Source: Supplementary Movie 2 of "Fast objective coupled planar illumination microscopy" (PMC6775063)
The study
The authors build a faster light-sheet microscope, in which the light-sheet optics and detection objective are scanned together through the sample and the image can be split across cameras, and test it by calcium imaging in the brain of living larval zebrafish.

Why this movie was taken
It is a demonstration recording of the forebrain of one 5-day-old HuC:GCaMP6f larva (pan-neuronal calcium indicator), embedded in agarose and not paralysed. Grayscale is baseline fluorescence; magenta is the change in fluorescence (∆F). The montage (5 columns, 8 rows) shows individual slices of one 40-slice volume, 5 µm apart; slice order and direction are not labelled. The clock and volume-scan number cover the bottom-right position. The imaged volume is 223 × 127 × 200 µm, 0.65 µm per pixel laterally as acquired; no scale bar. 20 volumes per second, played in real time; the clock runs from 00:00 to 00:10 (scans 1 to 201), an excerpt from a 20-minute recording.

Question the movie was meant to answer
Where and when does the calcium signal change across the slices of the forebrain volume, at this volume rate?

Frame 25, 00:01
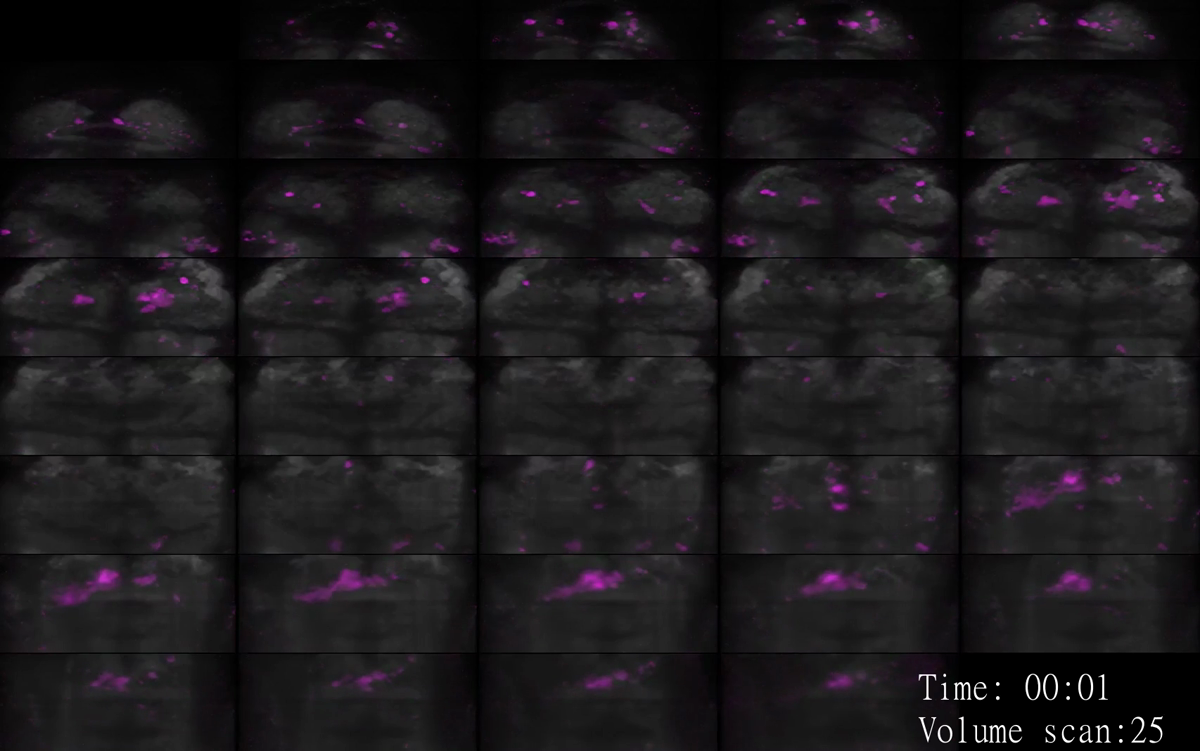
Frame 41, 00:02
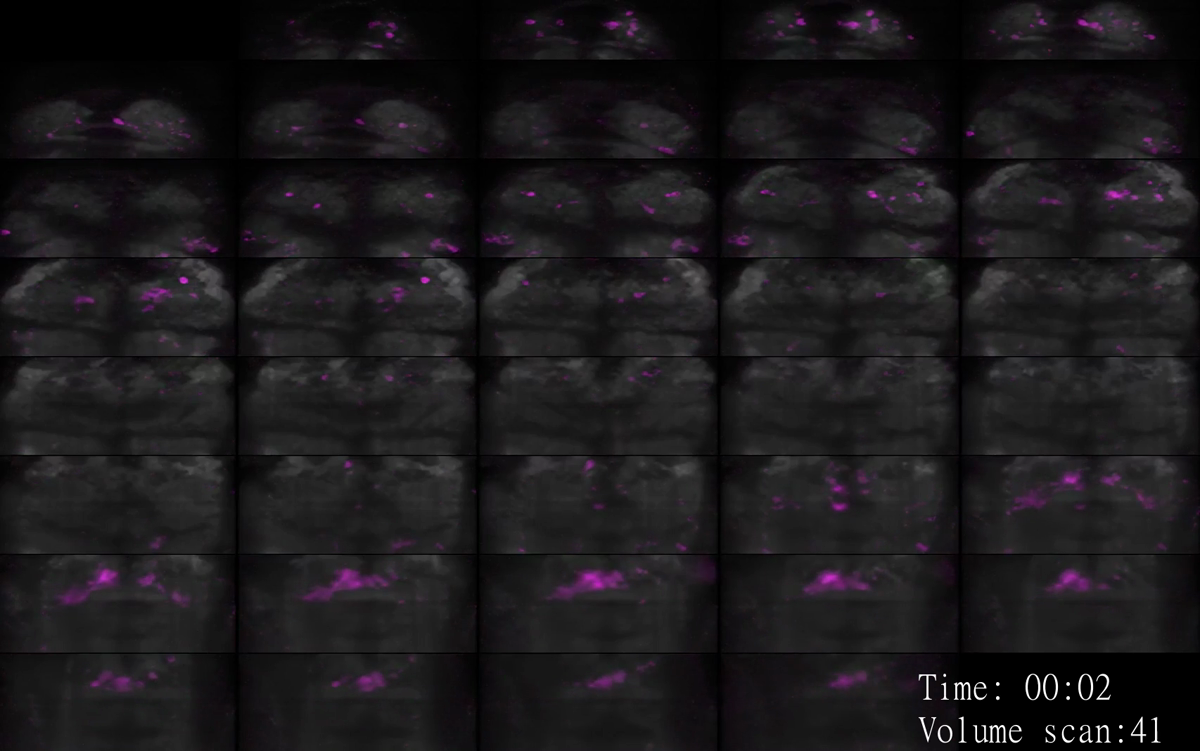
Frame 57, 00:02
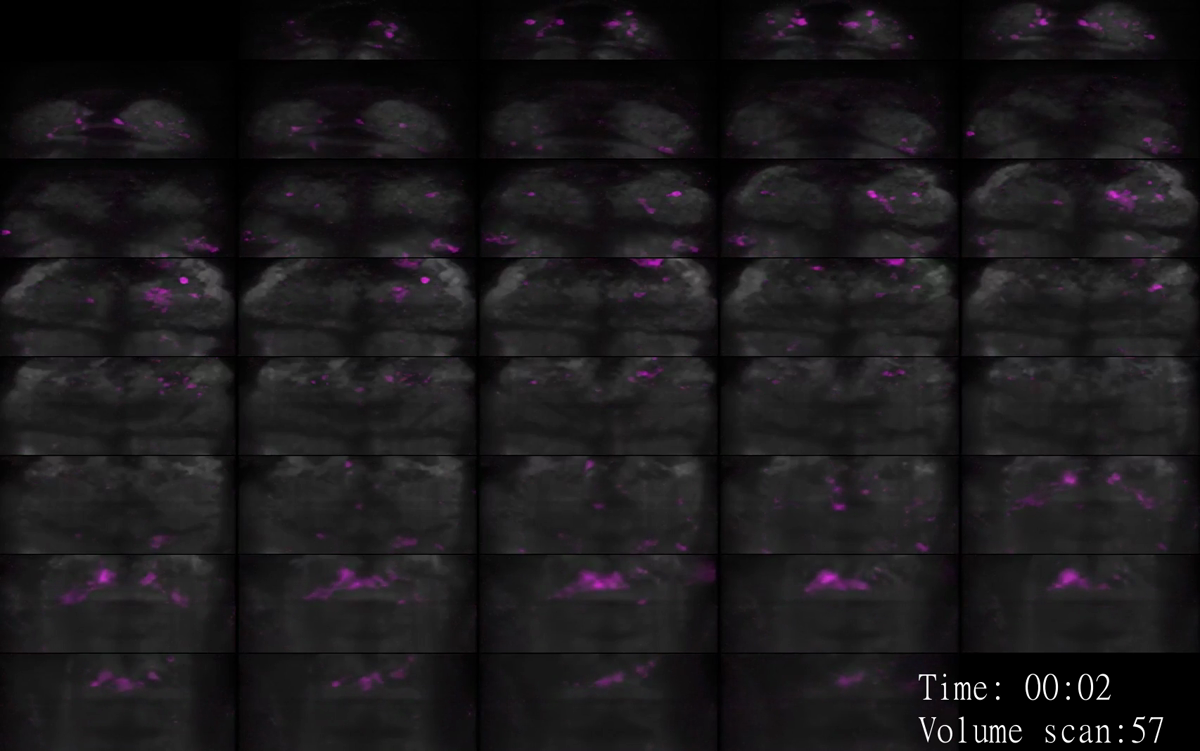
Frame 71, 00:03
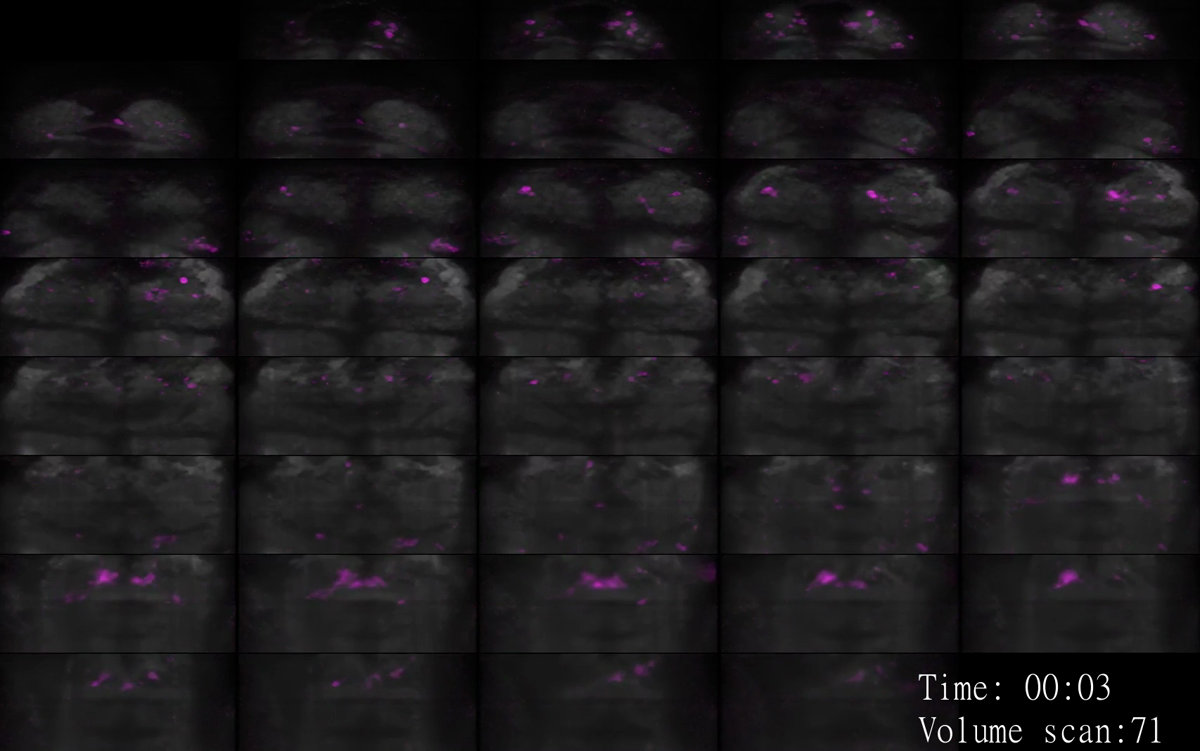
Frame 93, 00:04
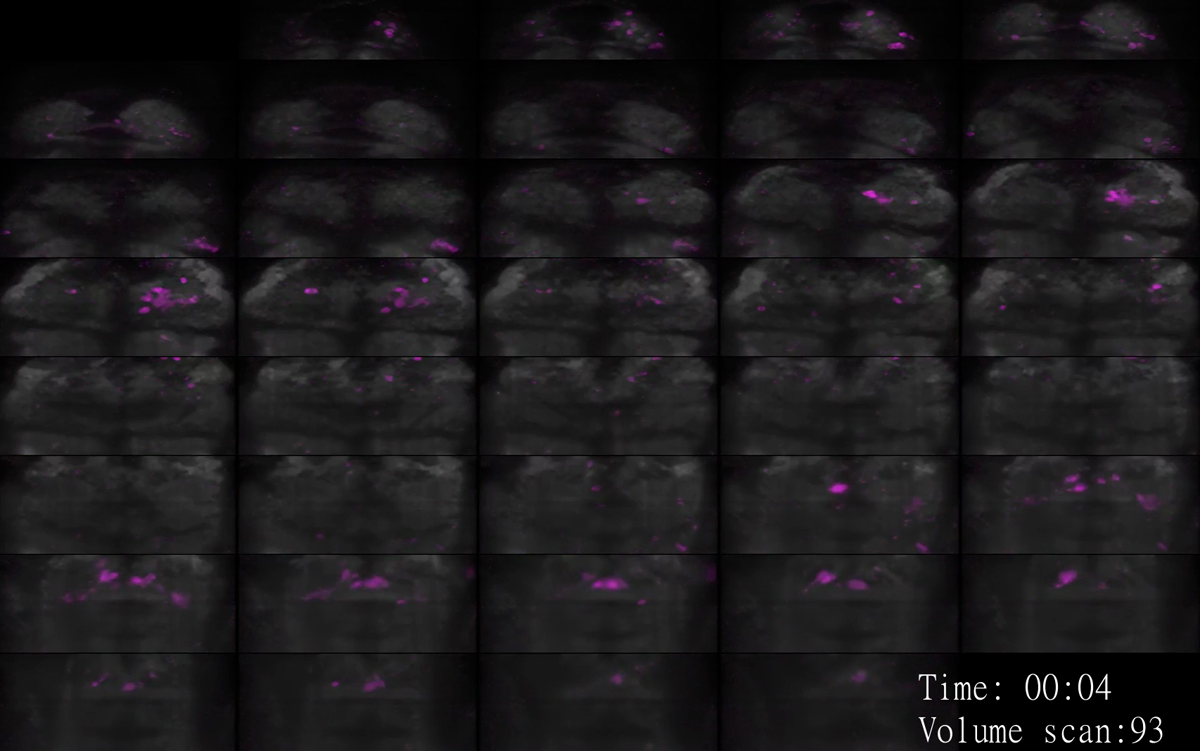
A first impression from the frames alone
Distant first-slice and middle-slice neurons may light up together at about 0.9, 2.3 and 7.9 s. Seen: the near-midline group in the first slices switches on around 0.9, 2.3 and 7.9 s. Small spots in the otherwise quiet middle slices appear or strengthen near the same times: a weak one-sided spot in the sheets around frames 23-29, bilateral foci around frames 52-69, and bilateral foci again by frame 161. The notes treat the middle slices as nearly silent and mention only the last coincidence. Inference: a sparse long-range assembly or a common modulatory input could recruit both sites about 100 µm apart, whatever the paired lobes are doing. The leading alternative is a small body movement at each time, because the larva is not paralysed and some of these foci sit near contrast edges.

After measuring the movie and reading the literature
Distant neuron flashes mostly do not coincide
A small group of cells in the first slices of a fish larva's forebrain flares up repeatedly, but mostly different cells about 100 µm away light up each time, at scattered delays, so this 10-second clip does not show that the two places are linked.

The question is whether cells in the first slices of this larval forebrain and cells about 100 µm away, in the middle slices, become active together. The decisive tests, on 20 minutes of raw traces and on a calcium-insensitive channel, cannot be run on this clip.

The first half of the observation is sound. A compact near-midline group in the first slices switches on at frames 18, 46 and 158, and also at 114 and 150, which the first reader missed. The middle slices contain real, cell-sized spots that last for seconds.

The link between them is not established. At frame 18 two middle-slice spots rise with the first-slice group. Near 46 a patch on the other side steepens after ramping since about frame 30, and spots on both sides follow at 54 to 64. Near 158 others rise between about 152 and 164. Of 67 middle-slice spots, none steps by more than 10 grey levels at two of the three events. Three do so above 5 levels, where 0.75 would be expected (p=0.089); this leans towards a link but disappears with all five bursts, 4 against 3.2.

Of 32 middle-slice onsets, 5 fall within ±3 frames of the three events against 3.5 expected, and 5 against 5.8 for all five bursts. Only the window from -5 to +12 frames shows an excess, 17 against 9 (p=0.010, or 0.021 allowing for the video's 4-frame rhythm), uncorrected among 32 overlapping tests. Nine of those 17 belong to the burst at frame 46. The other panels show no such excess (51 against 46), so a general rise in activity does not fully explain it. Three planted coincidences were not clearly detected (p=0.062), so a weak link could be missed.

Movement is an unlikely cause: fitted displacement steps in the middle slices stay below 0.03 px at all three events, although the step in panel 21 at frame 18 is at its 95th percentile and the grayscale may be a computed baseline. Compression coarsens onset times to 0.1-0.2 s.

The simplest account is unrelated spontaneous activity paired by eye; loose shared drive remains possible. What is seen is the spots and their times; independence and any cause are inferred. The paper's Fig. 4 plots cross-depth correlation in aggregate, and Supplementary Fig. 5 warns that heartbeat adds to it. Distributed larval assemblies are already published. The other movie cannot test this. The finding should score low.

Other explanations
1. Weak common drive or loose activity state, about 17%. For: widest-window excess; weak repeats; panels 6-10, 11-15 and 30-38 at their 97th-98th percentile at frame 18; shared vertical bands in Fig. 4b. Against: the excess is mostly one event of three and fades with five bursts. Mechanism untested.
2. Specific repeatable long-range assembly, about 4%. For: both sites at frame 18; one panel 23 spot at 18 and weakly at 158. Against: 0 of 67 at the stronger threshold.
3. Body or heartbeat movement, about 4%. For: unparalysed; sub-pixel heartbeat motion documented; displacement steps reached the 95th percentile in panels 13 and 21 at frame 18, the 97th in panel 4 and 87th in panel 24 at 158. Against: in panels 20-24 every step at the three events is below 0.03 px; other panels reach up to 0.21 px; a planted 0.3/0.5 px shift was recovered; spots are compact and persist for seconds. Caveat: the grayscale may be a computed, registered baseline, so raw motion is untested.
4. Video compression: does not make the spots, but coarsens onsets and favours same-frame matches.

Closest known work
PMC9940913 (opened, passages) is nearest: spontaneous neural assemblies across the larval zebrafish brain, including a sparse one spanning pallium, habenula and interpeduncular nucleus. Same kind of claim, established statistically over ~40,000 neurons; differs in that mine is one 10 s clip without confirmed linkage. Nothing is left as new beyond a possible unnamed pair of sites. PMC6775063 (source, opened): same recording, aggregate correlations only. PMC9450562 (opened, passages): habenula spontaneous activity with covariance centred near zero, and a cited statement that forebrain input drives it; relevant only if the first slices are habenula, which I did not establish. PMC6525332 (search result, not opened): resting functional networks in larvae.

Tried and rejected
Cross-correlation of rise signals: the largest value within ±12 frames is 0.35 at +8 to +9, but other shifts reach 0.41. Widening to panels 18-26 did not sharpen it (±3: 7 against 7.2; widest window still p=0.010-0.042 with three events). Step-count test: p=0.20-0.66. My earlier statement that no middle site repeats holds only above 10 grey levels; above 5, three spots do. At the extra burst at 150, panel 24 x1048 does step (+15), on a ramp that reaches 158. Slice timing was not corrected; it is at most 0.05 s. Anatomy of the first slices was left open.

